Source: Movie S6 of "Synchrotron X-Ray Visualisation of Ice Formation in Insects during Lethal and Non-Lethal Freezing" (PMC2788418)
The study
The authors cool intact fruit fly larvae in a small chamber from 0 to −30°C at 0.5°C per minute and film them with synchrotron X-rays. They compare diapausing Chymomyza amoena larvae, which can survive internal ice, with non-diapausing C. amoena and Drosophila melanogaster larvae, which cannot.

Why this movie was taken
It is the non-diapausing C. amoena example (third instar) at a relatively low sub-zero temperature; freezing began at −17.3°C. The larva hangs from a thermocouple in air. There is no dye or fluorescent marker. Left: the phase-contrast X-ray image, a two-dimensional projection through the whole body, in which air-filled tracheae are visible but many soft tissues cannot be told apart. Right: a subtraction image, where white marks differences between one frame and the next. Images were captured at 3.3 Hz, about 0.3 s apart; the movie plays at 9 frames per second, about 3 times normal speed. No clock or scale bar is visible in the frames supplied.

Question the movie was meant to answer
Where and how does ice form inside this larva, how long does it take, and do the body and its internal structures change?

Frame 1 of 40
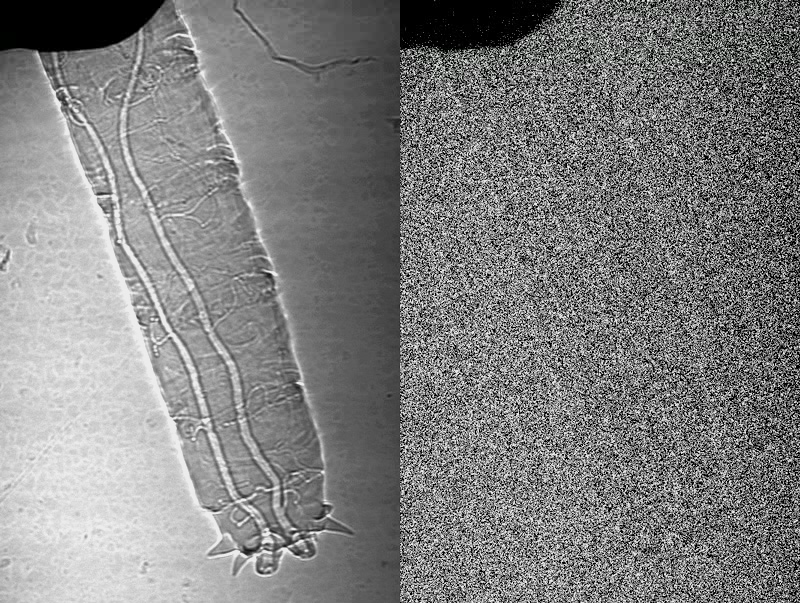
This third-instar larva is probably supercooled: its body water is still liquid well below its melting point, waiting for a first ice crystal. It hangs with its tail free, the spiny posterior end carrying two spiracles, and its front part hidden behind the opaque thermocouple mount. From each spiracle a dorsal tracheal trunk runs forward, giving off finer branches that carry air directly to the tissues. The trunks stand out because air and tissue refract X-rays differently; gut, fat body and muscle, all watery, mostly merge in projection. Around them lies hemolymph, which in an insect's open circulation bathes every organ, so ice that starts there could reach the whole body without crossing a cell.

In other insects, supercooling ends when a nucleator or chance cluster seeds a crystal, and the stored undercooling then drives rapid growth and releases heat. Here freezing began at −17.3°C, so growth should be fast, and this non-diapausing larva is not expected to survive it.

For now the trunks are continuous and air-filled, the body outline is smooth, and the subtraction image holds only uniform noise within and outside the body. No ice front or organised movement is detectable, although static ice would not show in a difference image.

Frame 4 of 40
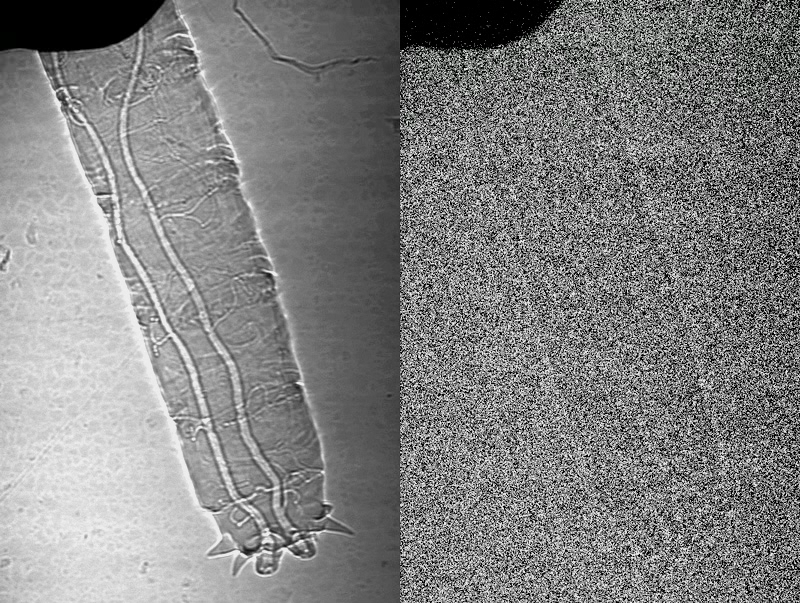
The larva shows no sign of freezing over these roughly 0.9 seconds, so its visible body water is probably still supercooled. Both dorsal trunks and their side branches stay air-filled and in place, and the body wall neither bulges nor shifts. If a front were crossing the hemolymph at this degree of undercooling, it should disturb neighbouring tissue over successive frames. Instead, the subtraction image shows only a tiny fleck near the anterior body wall that is gone in the next frame, and a faint speckle near the posterior flank. Neither spreads, so neither is evidence of a growing crystal.

At 0.5°C per minute the chamber cools by less than 0.01°C in this time, so the larva is effectively waiting at constant temperature. When ice does start, its timing will probably depend on a chance nucleation event more than on further cooling. Ice could already have begun in the hidden front part.

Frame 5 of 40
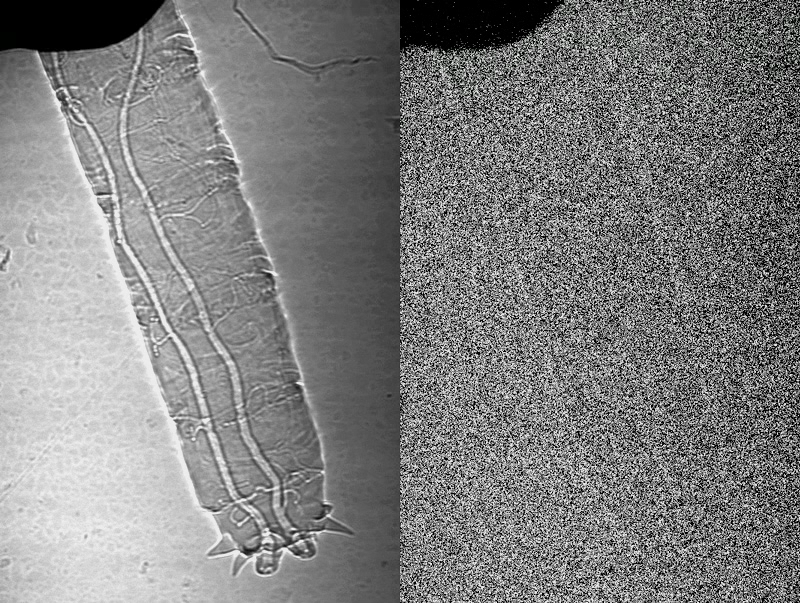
The larva stays quiet for another 0.3 seconds, with no sign that ice has started in the part of the body we can see. The faint speckle noted near the posterior flank has vanished instead of spreading, so it was noise and not a crystal seed. A growing crystal would be expected to leave fresh differences at its advancing edge in each frame, but the subtraction image is again evenly grainy inside and outside the body.

The stillness says something about physiology too. Tracheae are tethered to gut and body-wall muscle, so a contraction or a peristaltic wave should tug on them, yet the trunks and fine branches hold their positions. The larva is probably in chill coma, in which, as known from other insects, cold silences nerve and muscle by disrupting ion balance and excitability. If so, movement that appears later is more likely to be driven by ice than by muscle.

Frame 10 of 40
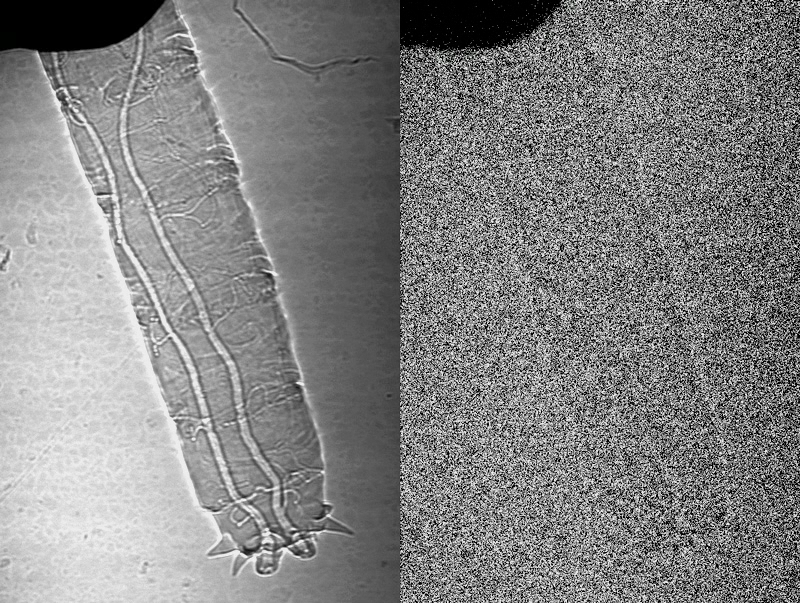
The larva remains quiescent for another 1.5 seconds or so, and its visible body water is probably still supercooled. The dorsal trunks, their fine branches and the body wall all hold position, and the subtraction image shows only noise that changes from frame to frame, with nothing that persists or advances along the body.

The stillness extends to the region where the heart should be. In fly larvae, the dorsal vessel runs along the midline between the two trunks, with its pumping chamber near the tail, and its beat normally jostles the neighbouring tracheae. The posterior trunks show no such rhythmic shift here, so the heart is probably stopped or very weak, which fits chill coma, although the vessel itself cannot be made out. If so, circulation would not be stirring the hemolymph, and ice would have to spread through it by crystal growth rather than being carried by flow.

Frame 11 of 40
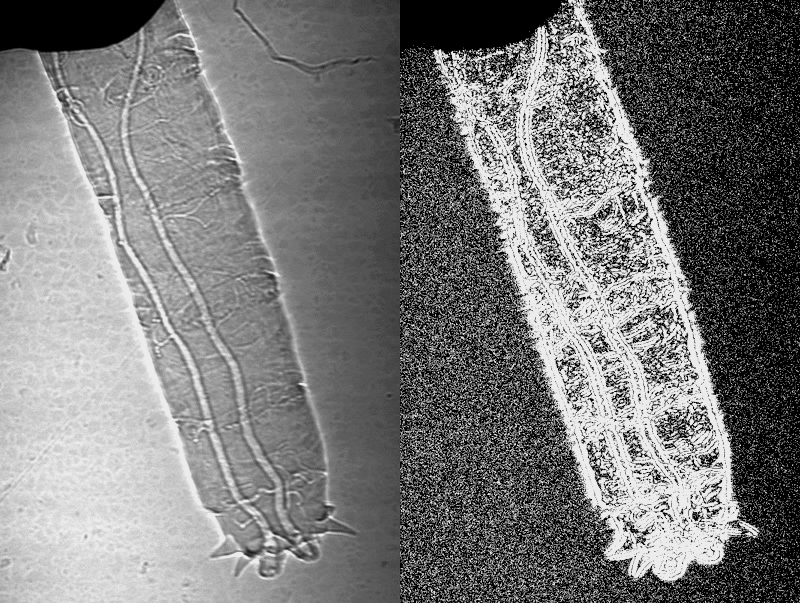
The larva's long quiet ends abruptly: within about 0.3 seconds the whole visible body stretches and shifts, most likely because ice has begun. The body wall, both dorsal trunks, their branches and the spiracles all leave doubled edges. Tissue beside the mount moves least, and displacement grows steadily toward the tail, which is pushed away from the mount and toward the flank farther from the trunks. The visible body lengthens by about 0.4%, and its walls part by roughly 0.3 to 0.7% of its width. The mount and the nearby fibre stay still, so this is not camera movement.

A rigid swing on the mount would not stretch the body, and a contraction of lengthwise muscle would shorten it. Becoming longer and wider together fits expansion from within, since water expands by about 9% as it freezes. The seed may lie in the hidden front part. Doubled edges still report displacement and not ice itself, so ice remains an inference.

The trunks stay continuous and air-filled. Some fine branches look blurred, probably by the motion, so any new tissue texture cannot yet be judged. No front is resolved, and the onset cannot be located.

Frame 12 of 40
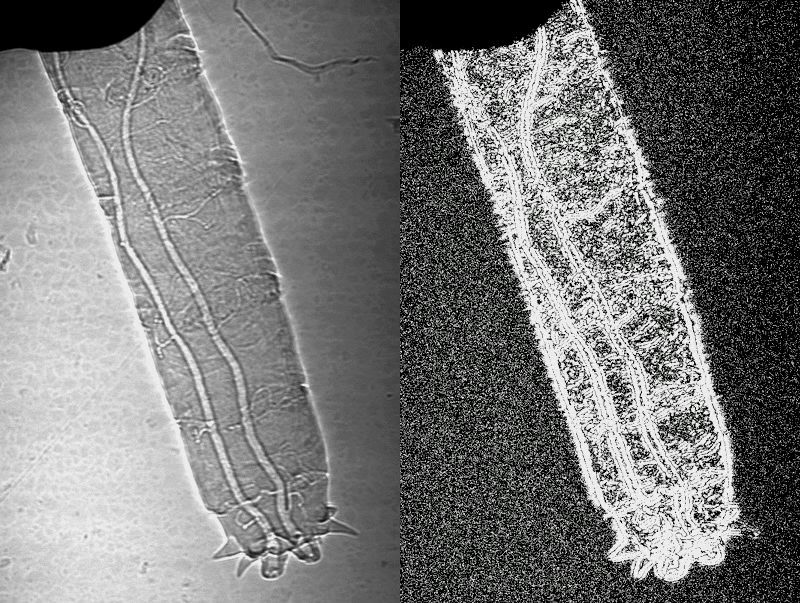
Expansion continues through a second 0.3-second interval, which makes ice growth the best explanation. The tail moves away from the mount again by almost as much as before, and still toward the flank farther from the trunks. This time tissue beside the mount moves tailward nearly as far as the tail does, so much of the new push probably comes from the hidden front or the tissue right behind the mount. The body wall, trunks and spiracles again leave doubled edges.

A faint, fine grain is now appearing in soft tissue that was smooth, most clearly in the front half between the trunks and the far wall. Sliding tissue sideways would not create new texture, so this may be ice crystals among hemolymph and tissue, although the difference image is still dominated by displacement. No front or direction of spread is visible.

Growth should be fastest now. At about 17°C of undercooling, released heat would rewarm the body after roughly a fifth of its water froze, and further ice would then wait on heat loss. The trunks remain air-filled, unbroken and similar in width, so any pressure has not visibly collapsed them.

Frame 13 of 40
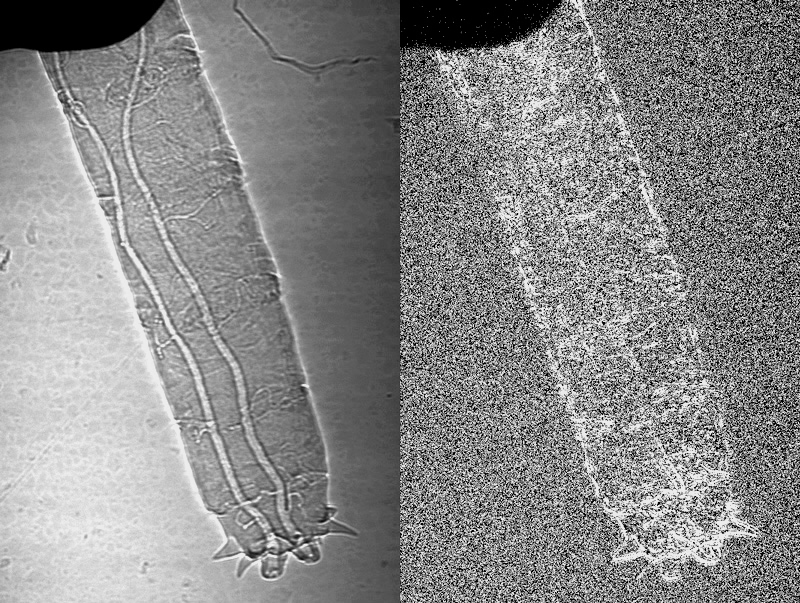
The larva's sideways shift largely stops within this 0.3 seconds, leaving a smaller movement along the body axis, away from the mount. All levels of the visible body slide tailward by nearly the same small amount, only slightly more at the tail. That pattern suggests that expansion in the hidden front, or just behind the mount, is pushing the rest of the body outward. A muscle contraction would pull the tail toward the mount instead. The trunks and flanks, which mark sideways shifts best, leave only broken edges, while transverse folds, side branches and the posterior spines stand out.

The subtraction contrast has been rescaled, so pattern is a safer guide than brightness. Even so, the front half holds more internal difference than mid-body, and the fine grain in its soft tissue is becoming stronger while the displacement fades. Texture that grows as movement dies supports ice among the tissues.

No front is visible yet. The trunks remain air-filled and continuous.

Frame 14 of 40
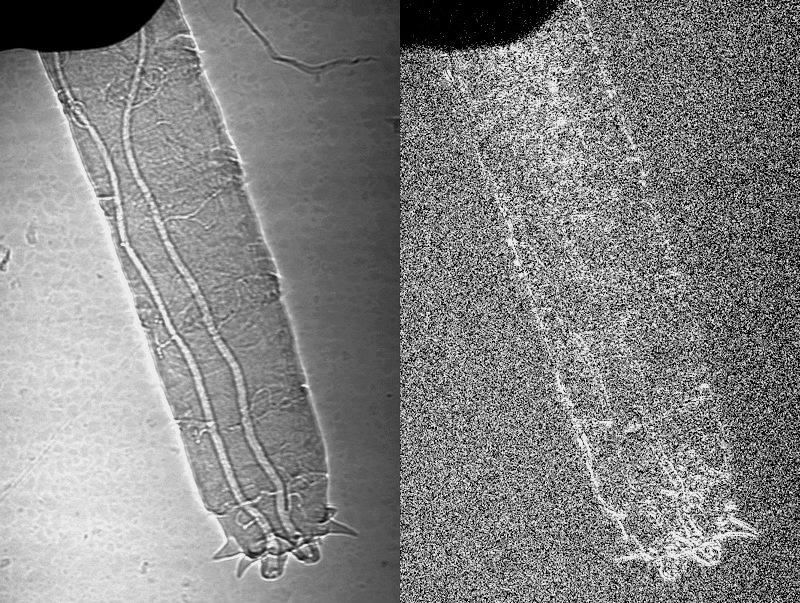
The freezing activity is drawing toward the mount end of the visible body, where diffuse speckle now fills the tissue between the flanks. The trunks and body wall there leave only faint, broken edges, so the inside is changing more than the outline moves. That is what ice altering the texture of hemolymph and soft tissue would produce, and the grain there is still strengthening. Close to the mount the walls also part slightly more, while the body farther back hardly widens, so swelling and internal change coincide.

At the tail, the spines, spiracles and last stretch of the trunks keep leaving sharp edges, joined by one posterior flank. The whole body is still being pushed tailward by a very small amount, and the free end begins to swing back toward the trunk-side flank. The transverse folds and branches along mid-body have mostly faded.

The patch has no sharp edge and has not yet been seen to advance. The trunks stay air-filled and continuous, so any ice has not visibly crushed or flooded them.

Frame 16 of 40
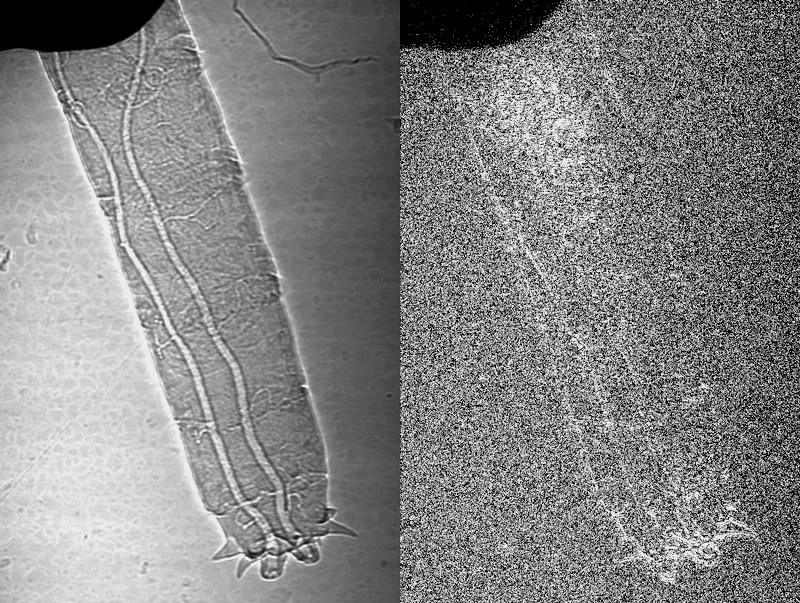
Change inside the front half of the larva is now separating from movement of its outline, which strengthens the case for internal ice. The speckled patch has lasted through these 0.6 seconds and become more compact, strongest between the trunks and the farther flank, and its brightest part moves tailward by roughly 0.3 of a body width. The tissue there is also turning visibly grainier. Passing displacement would not leave such a texture behind.

The walls beside the patch part by about another 0.3% of body width, with both flanks moving outward, so the front end is swelling where the texture changes. Neither a swing nor a contraction would do that. Projection cannot say whether the ice lies in hemolymph, gut or fat body.

Free growth in strongly supercooled fluid would probably cross this small body quickly. A patch moving this slowly may instead be crystal thickening after released heat has warmed the tissue, or growth held back by tissue barriers. The posterior flank has gone nearly quiet, and the spines and spiracles shift less than before. The trunks stay open and air-filled.

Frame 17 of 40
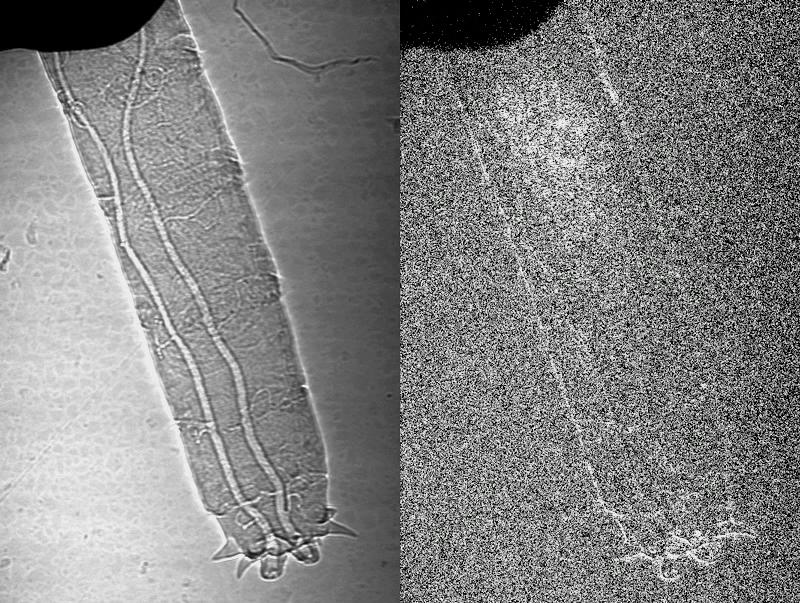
The zone of internal change is advancing toward the tail, probably as ice spreads or thickens through hemolymph and soft tissue. Within 0.3 seconds the brightest part of the speckled patch moves about a third of a body width, and a quiet strip opens between it and the mount. That strip suggests that the tissue nearest the mount has finished its fastest change, although slow thickening there could go undetected.

The front of the larva is swelling around this zone. The wall nearer the trunks leaves a thin difference edge along most of its length and the far wall a short one near the mount, while the trunks stay nearly still. Since the speckle gathered near the mount, the two walls there have moved in opposite directions, both outward, so this is true widening. A swing on the mount would carry both walls the same way.

The spines and spiracles still leave crisp edges, mostly across the body axis, as the tail keeps being pushed very slightly outward. The trunks remain open, air-filled and unbroken.

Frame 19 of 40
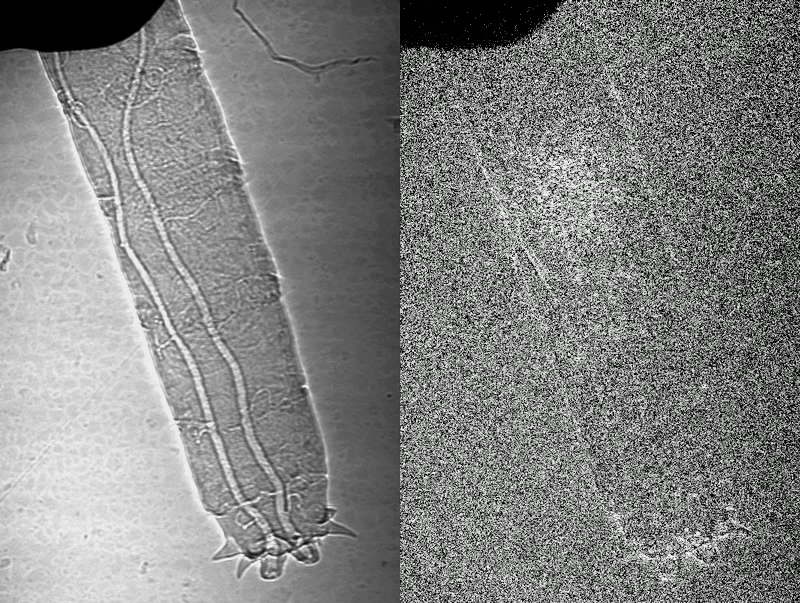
The freezing zone keeps moving toward the tail, probably as ice works back through the hemolymph and soft tissues. Over these 0.6 seconds, both the brightest part of the speckled patch and the rear edge behind it advance by roughly 0.4 of a body width. The rear edge is the clearer boundary: behind it the tissue is quiet and its new grain has stopped changing. The leading side fades out gradually, so no sharp front can be drawn.

Mechanically, the larva seems to be setting from the mount backward. Tissue beside the mount no longer shifts, while tissue within and beyond the zone is still being pushed tailward by tiny amounts. The walls of the front half continue to part, and the near wall and neighbouring trunk leave edges beside the patch. Expansion of newly formed ice would do this. Whether the quiet tissue is fully frozen or only too stiff to move cannot be told.

The spines and spiracles shift less by the end, as the tail's outward movement slows. The trunks remain air-filled and continuous.

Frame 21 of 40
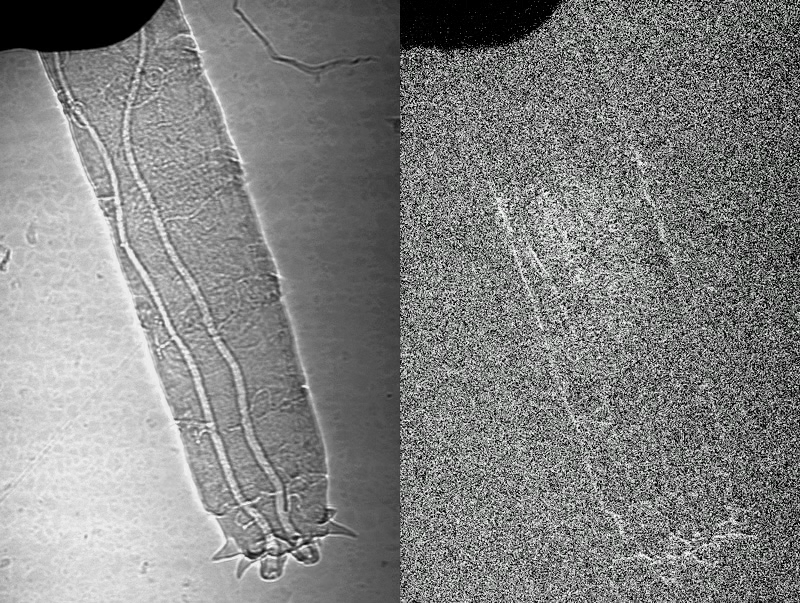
The freezing zone is still working toward the tail, and a stretch of swelling body wall travels with it. On the flank farther from the trunks, the displaced stretch of wall moves about half a body width tailward over these 0.6 seconds, keeping roughly level with the speckled patch inside. By the end both walls leave edges at that level, the nearer trunk shifts too, and the wall just behind the mount is quiet. The walls have moved outward on both sides over the front half and mid-body, so this is widening and not just a bend.

Inside, the quiet tissue behind the patch grows by a further quarter of a body width. The patch itself is paler and more drawn out tailward, as if the change were becoming slower or spread over more tissue. Hemolymph freezing between the organs would swell the body in this way, but projection still hides which tissue is involved.

The tail keeps being pushed outward, very slowly, and swings slightly toward the trunk-side flank. The trunks remain air-filled and continuous.

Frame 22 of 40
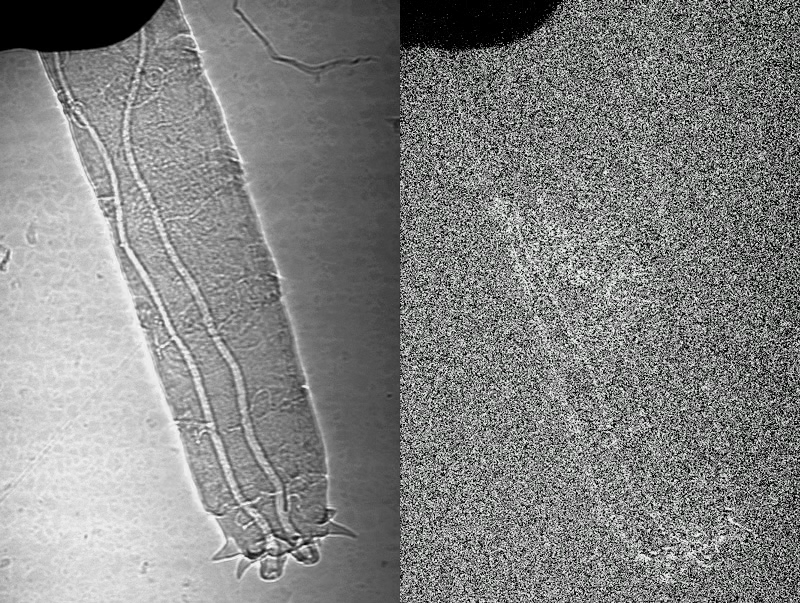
The freezing zone now reaches about mid-body, extending mainly on the side away from the trunks. The most distinct speckle lies between the inner trunk and the far body wall, nearly half a body width farther tailward than 0.3 seconds ago. Near the trunks the change has barely advanced, and the quiet region behind it has hardly grown. Ice may therefore be taking different paths at different rates around overlapping organs, although the patch is faint and a single interval could exaggerate the difference.

Tissue closer to the mount stays quiet and keeps its new grain. Persistent texture behind a moving zone is expected if ice stays in place once it has formed, whereas displaced soft tissue would not leave it. Hemolymph still cannot be separated from gut or fat body.

The nearer wall and trunk leave only faint edges and the far wall none that is clear. Noise is also stronger in this interval, so a real pause in swelling cannot be claimed. The spines and spiracles keep shifting, so strain still reaches the free end ahead of the patch. The trunks remain air-filled and unbroken.

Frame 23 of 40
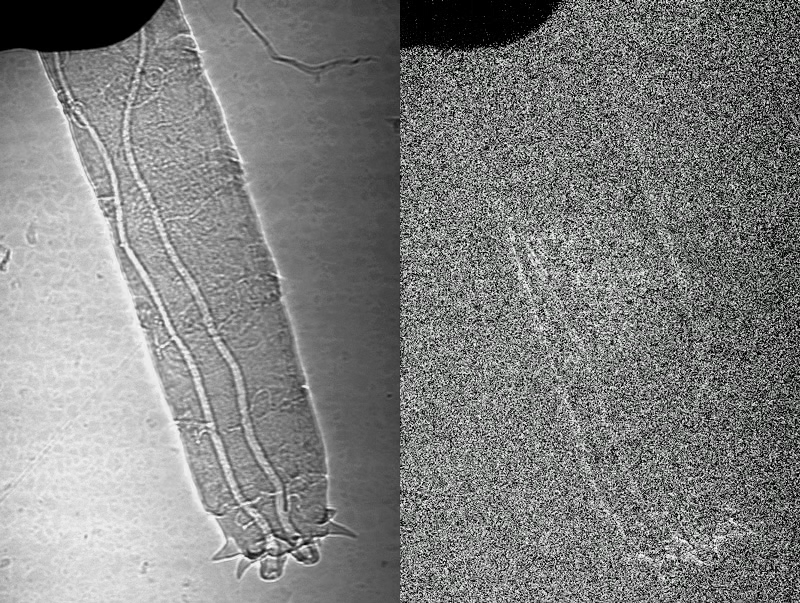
The quiet, grainy region behind the freezing zone catches up, advancing by about a quarter of a body width in 0.3 seconds, while the zone itself stays near mid-body and weakens. Tissue that was changing a moment ago has probably finished its fastest freezing, as expected if each level goes through a limited burst of crystal growth or thickening before it settles.

Both walls and the trunk beside the nearer wall leave difference edges near mid-body, level with the zone, while the walls closer to the mount stay quiet. This fits continued swelling where ice is forming, as seen farther forward earlier. The nearer wall also leaves a fainter edge back toward the tail, with no equally clear match on the far side. A slight swing of the tail toward the trunk-side flank would add to the swelling on that side and offset it on the other.

The spines and spiracles keep shifting slightly, so strain still reaches the free end. The trunks remain air-filled, continuous and similar in width.

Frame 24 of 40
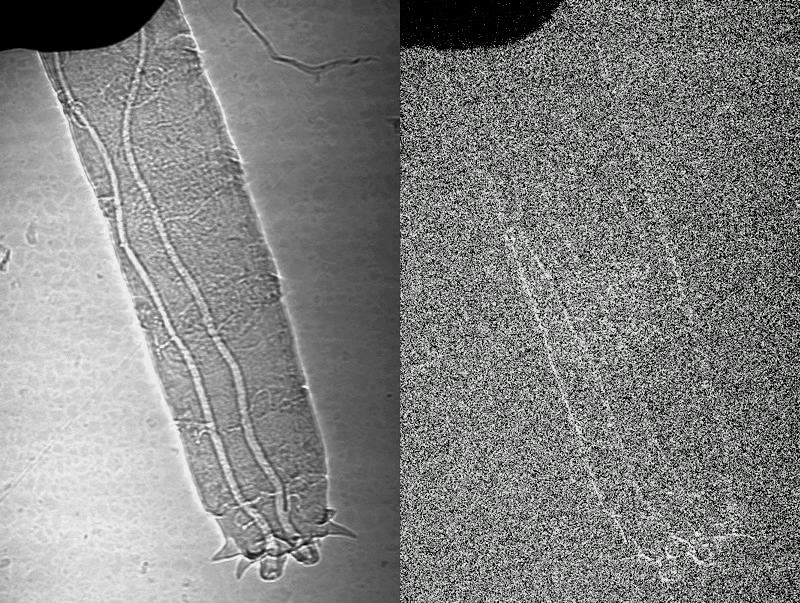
The larva is widening at mid-body while its hind end swings slightly, and together these movements explain an uneven pattern along the two flanks. The wall nearer the trunks leaves a crisp, almost unbroken edge from mid-body to the tail, and the neighbouring trunk shifts with it. The far wall moves mainly from behind the mount to mid-body.

At mid-body both walls have moved outward over the last 0.6 seconds, parting by about another 0.4% of body width, which fits ice expanding there. Toward the tail the near wall, the trunks and the tail itself all drift toward the trunk-side flank. Swelling and swing therefore add on that flank and largely cancel on the other. The swing may follow from uneven expansion farther forward. Liquid hemolymph ahead of the ice could also pass pressure to the cuticle, but nothing here measures pressure.

Speckle stays faint near mid-body and advances only a little. The tail is still being pushed outward by a very small amount. The trunks remain air-filled and unbroken.

